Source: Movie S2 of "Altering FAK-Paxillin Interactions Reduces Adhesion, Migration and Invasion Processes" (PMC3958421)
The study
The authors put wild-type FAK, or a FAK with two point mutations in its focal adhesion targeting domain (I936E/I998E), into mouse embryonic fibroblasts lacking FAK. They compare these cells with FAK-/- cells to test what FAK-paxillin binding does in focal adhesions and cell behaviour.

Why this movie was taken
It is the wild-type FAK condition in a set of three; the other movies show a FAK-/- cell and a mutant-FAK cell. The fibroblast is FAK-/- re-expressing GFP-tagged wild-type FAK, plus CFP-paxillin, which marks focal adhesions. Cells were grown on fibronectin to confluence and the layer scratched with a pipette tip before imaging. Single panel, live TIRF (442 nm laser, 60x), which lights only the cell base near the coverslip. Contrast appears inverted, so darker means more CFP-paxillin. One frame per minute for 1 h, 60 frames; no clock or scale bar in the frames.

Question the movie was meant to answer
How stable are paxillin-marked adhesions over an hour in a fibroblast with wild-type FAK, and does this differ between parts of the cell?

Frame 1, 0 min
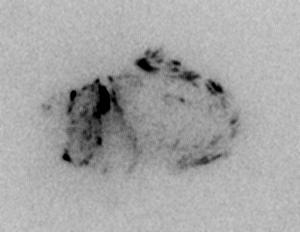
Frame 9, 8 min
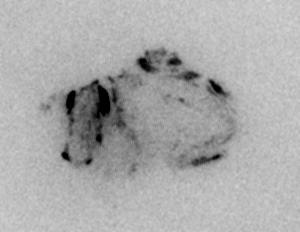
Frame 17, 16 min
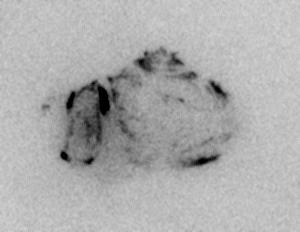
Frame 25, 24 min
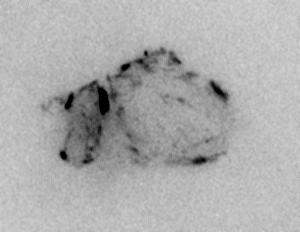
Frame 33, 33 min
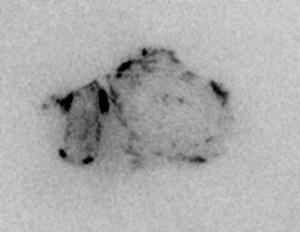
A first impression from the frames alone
The 'narrow end' may be a second, separate fibroblast, with the most durable plaque lying along the cell-cell border. Seen: a thin paxillin line runs beside the largest plaque for the whole hour and curves down to the basal margin. Near the apex a paler cleft separates line from plaque. The narrow region has a higher diffuse and punctate paxillin signal than the broad part, with a fairly abrupt change across the border, and it has its own outline with adhesions at four corners. The largest plaque lies along this border, not on a free edge. Known: neighbouring transfected cells often express different amounts, and a scratched monolayer contains abutting cells. Inference: the two parts may be two cells. If so, the regional contrast in adhesion stability compares cells or a contact zone, not front and rear of one cell. A transverse arc, membrane fold or thickened region in a single cell could give the same picture.

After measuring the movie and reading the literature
One filmed fibroblast may be two touching cells
In one movie, a supposed single fibroblast has two parts with separate outlines and a threefold difference in labelled paxillin in all 60 frames, so it is somewhat more likely two touching cells than one, though the movie cannot prove it and the paper's figure labels this cell as mutant rather than wild type.

No nucleus, membrane, junction or bleaching data exist for this movie, so whether it shows one cell or two cannot be settled. What follows concerns one object in one movie.

The visible features are real. A thin paxillin line beside the largest plaque stands above interior texture in 60 of 60 frames at mid-height; its lower end is faint and mobile. Diffuse signal is higher in the narrow part than in the broad part in 60 of 60 frames, by a median factor of 3.1. The fall is graded, through a bright wedge, not the single abrupt step described. The narrow part has its own right margin, and below the plaque the line drifts away from it, although higher up it does not. The plaque's core stays dark in 60 of 60 frames, but it is clipped, so 'most durable' is untested beyond that.

I put two cells at about 57%. In favour are the two adhesion-ringed outlines, the notch between them, a diffuse spread wider than in the lone S1 cell, and a similar line at the one known touching border in S3. Against it, that S3 border has only a 1.14-1.27-fold diffuse difference, the cleft is never empty, and by the printed scale bar the whole object is no larger than single fixed cells in Fig S2. The bright wedge first seemed a strong objection, but the space between separate cells in S3 is bright too. A single cell with a thick rear remains a serious rival at 37%.

If there are two cells, the contrast in adhesion stability would compare neighbours. That contrast is itself weak: 4/9 stable adhesions in the narrow part against 1/12 in the broad part (p=0.12), vanishing at a lower threshold (5/10 against 4/11).

The firmer result came from the paper. Fig 4A shows this cell as mutant FAK, the S1 cell as wild type and the S3 cell as FAK-/-: three of three movie captions disagree with the figure. I cannot tell which is wrong. The figure's trailing-edge arrows point near the lower end of the line, and its overlay shows the narrow part as largely stable. Whether that part was counted is not stated.

Touching cells in a scratched layer are ordinary. The nearest paper opened reports the opposite behaviour at contacts, rapid adhesion loss in neural crest. One plaque at an unproven border does not challenge it.

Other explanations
1. One cell with a thick, bright rear and a broad lamella, the line being an edge or bundle: about 37%. For: filled wedge, small narrow part, out-of-focus haze (16-20 below the narrow part and wedge, 7 below the broad part), captioned as 'a fibroblast'. Against: the narrow part's own ring of adhesions, the notch, ratio about 3.1 in 60/60 frames, separate movement of line and margin.

2. Glow, uneven TIRF light or display clipping as the whole cause: about 6%. For: saturated plaques, clipped display, S3's bright gap shows how strong glow can be. Against: the signal steps follow adhesion-ringed margins, and the line moves. Uneven light is not excluded.

Late division or a bridged pair is part of the two-cell estimate and is not testable.

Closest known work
Nearest: PMC5988567 (opened): cell-matrix adhesions disassemble from 30 s after neural crest cells collide, through N-cadherin/Src/FAK. Same subject: matrix adhesions beside a cell-cell contact. Differs: here 1 plaque beside 1 unproven border lasts 60 min, with no collision seen and genotype uncertain. What is left as new is only this unproven single case.

PMC3958421 (source, opened): same cell and stability contrast in Fig 4A; no second cell discussed.

PMC4786774 (opened): cadherin-11 in paxillin-positive adhesions, N-cadherin only at contacts; no border-stability data in the passages read.

PMC3136503 and PMC7463699 (not opened, listings only): TIRF paxillin dynamics in 3T3 cells; FAK and the cell rear.

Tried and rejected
- Fluctuation correlations between regions: dominated by shared drift.
- Thresholded plaque area: jumps from 808 to 310 px as objects merge and split; replaced by a fixed footprint.
- Cleft as an empty gap: not demonstrable because of blur.
- Wedge brightness as disproof of two cells: dropped, since a bright gap exists in S3.
- Threefold step as a general mark of a border: not supported, S3's border gives 1.14-1.27.
- Regional stability as a firm difference: depends on threshold.
- Genotype comparison across movies: one field each and conflicting labels.
- Published correction: none among the search hits.

